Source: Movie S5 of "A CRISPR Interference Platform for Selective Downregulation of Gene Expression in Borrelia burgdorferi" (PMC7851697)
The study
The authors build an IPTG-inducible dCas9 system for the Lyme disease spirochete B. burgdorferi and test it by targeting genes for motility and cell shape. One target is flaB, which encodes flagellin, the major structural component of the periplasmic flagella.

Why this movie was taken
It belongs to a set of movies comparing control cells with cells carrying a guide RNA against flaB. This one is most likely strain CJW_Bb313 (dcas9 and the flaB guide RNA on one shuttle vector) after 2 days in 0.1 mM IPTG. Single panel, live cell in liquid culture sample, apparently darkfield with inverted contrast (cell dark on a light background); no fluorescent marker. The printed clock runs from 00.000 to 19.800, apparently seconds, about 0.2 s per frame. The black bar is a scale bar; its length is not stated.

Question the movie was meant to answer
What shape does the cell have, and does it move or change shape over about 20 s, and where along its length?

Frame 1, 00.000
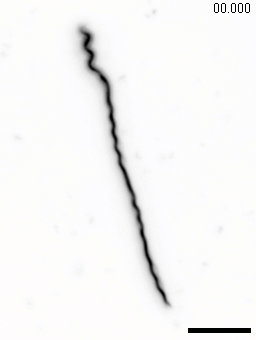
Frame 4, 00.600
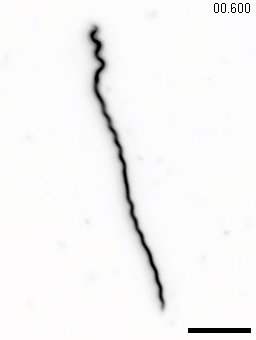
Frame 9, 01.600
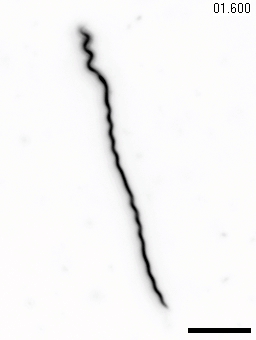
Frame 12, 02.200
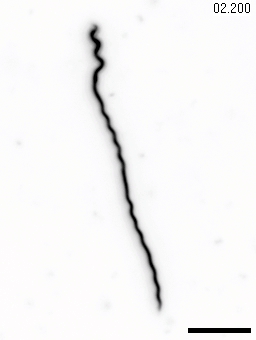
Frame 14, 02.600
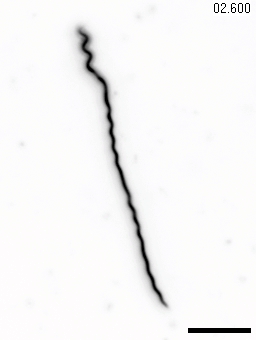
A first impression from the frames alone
The wavy pole keeps its place for 20 s while the far pole wanders, so the cell may be tethered near its wavy end. Seen: in every hold of a given pose the wavy pole returns to almost the same place, within about a cell width as read from the contact sheets. It occupies two fixed places, one per mirror pose. The far pole wanders sideways by several cell widths, for example during frames 20-43 and between frames 1, 82 and 100. Known: a free rod drifts about its middle, so both ends should wander about equally. Inference: the cell pivots near the wavy end, either at a swivel-like contact with the glass on the roll axis or because drag is higher there. The tip itself is not glued, since it swings across at each half-roll. This matters because the lack of swimming may then come partly from tethering rather than only from too little flagellin. The notes treat the hold as unlocated glass contact and do not compare the two poles.

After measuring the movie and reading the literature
Rolling Lyme spirochete is held, not drifting
One Lyme spirochete made short of flagellin rolls back and forth on the spot while specks in the fluid drift past it, so it is probably held by something, perhaps near its wavy upstream end, and its failure to travel in this movie cannot by itself be read as lost swimming power.

The finding says that the wavy pole of this flagellin-depleted Borrelia keeps its place while the far pole wanders, so the cell may be tethered near the wavy end. What the tether claim most needs, a known height above the glass and a released cell, cannot be had from this movie.

The observation is half right, in one cell. With frames sorted into the two mirror poses by shape alone, the coil repeats its lateral place to 0.16-0.25 µm while the far zone scatters about twice as much (variance ratio 4.0, CI 2.5-7.1; marginal in pose B alone). But several measurements go against a still pole and a wandering pole. Midcell scatters as much as the far pole, a quieter zone lies three quarters of the way along, and a rigid fit puts the pivot near midcell. Over the whole movie the coil is the most mobile stretch, swinging about 1.6 µm at each flip. Part of its stillness is geometric: at rest the bend lies in the image plane, where small roll errors hardly show.

The better evidence for holding was not in the first reading. The medium moves. Specks drift at 0.5-1 px per frame, up to 0.8 µm/s, from the wavy towards the far pole, throughout the movie and also beside the cell, yet the cell's midpoint trend is about 0.02 px per frame. A background spot stays fixed, so the movie was not registered on the cell. Sharp specks right beside the cell are too few to show drift on their own (0.55±0.34), so a stagnant layer remains possible.

In the five depletion movies 4 of 6 cells stay in place (S5, S6 and both in S7) and 2 of 6 go roughly with their specks (S4, S8). In S6 and S7 the same measurement recovers obvious glued poles, 0.25 and 0.01 px against 12.5 and 2.9 px at the free ends. Our cell is looser than these, which suggests a swivel or several weak contacts; that is inference. Being upstream favours the wavy quarter as anchor, at about even odds. That attachment contributes to the lack of swimming is untested.

The paper calls S5 twitching and S7-S8 Brownian motion or drift, and the passages searched mention no attachment; Figs 4, S5 and S6 show shape and flagella, not motion. Spirochetes that move while surface-held (PMC2237901) and that hold against flow (PMC2542414) are known. What is left is one new case, useful mainly as a caution when scoring motility from these movies.

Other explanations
1. Two or more weak contacts, or contact along much of the cell (0.25): for, quiet zone at three quarters and the doubly held S7 cell; against, a filament pinned at one end can have a bending node near there.
2. Stagnant layer at the glass while specks flow higher up (0.12): depth unknown, and sharp specks beside the cell are not significantly moving alone (0.55±0.34); against, sharp specks overall drift like blurred ones and axial motion is below free diffusion (a wall also lowers diffusion).
3. Higher drag in the coil without contact (0.05): drag cannot hold a cell still in moving medium.
4. Swimming upstream exactly at flow speed (0.02): rolls and pauses are irregular, yet a 19-frame hold shows no advance.
5. Registration (0.02): static spot fixed.
6. Geometry, which contributes under any cause: at rest the bend lies in the image plane, where small roll errors hardly shift the coil.

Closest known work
Nearest, PMC2237901 (opened, passages): live B. burgdorferi tethered to a platelet on glass shuttle along their own length. Same: surface-held spirochete still moving. Differs: sliding contact, motile cells, no flow or end-variance test.
PMC2542414 (opened, passages): B. burgdorferi tether, drag or adhere to vessel walls under flow. Same: holding against flow; differs: host endothelium, not flagellin-depleted.
PMC7921401 (opened, one passage): mentions adhesion-linked 'wriggling' and 'lunging' states, citing work I did not open.
PMC7434897 (not opened, abstract start): Leptospira with one end inserted in gel.
Left as new: one flagellin-depleted cell rolling by half-turns while held in a drifting medium, and the count of held versus drifting cells in these movies. Ten searches at most were possible and seven were made, so absence in print is weak evidence.

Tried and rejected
Raw SD over all frames gives the opposite of the claim. Pose split by lab position was circular and was replaced (16 then 23). A rigid pivot at the wavy end is rejected (16). Speck correlation is unstable in S6 and beyond lag 2 in S4, so no S6 flow direction is claimed (24). S4 and S8 match is rough: S4 cell -0.89,+0.97 vs specks -0.65,+0.87 px/frame by linking; S8 cell +0.97,-2.48 vs +0.53,-2.05 (17, 26). A first flow-by-distance run returned nothing (39) and was redone in simpler form (42). S1 and S2 not opened.

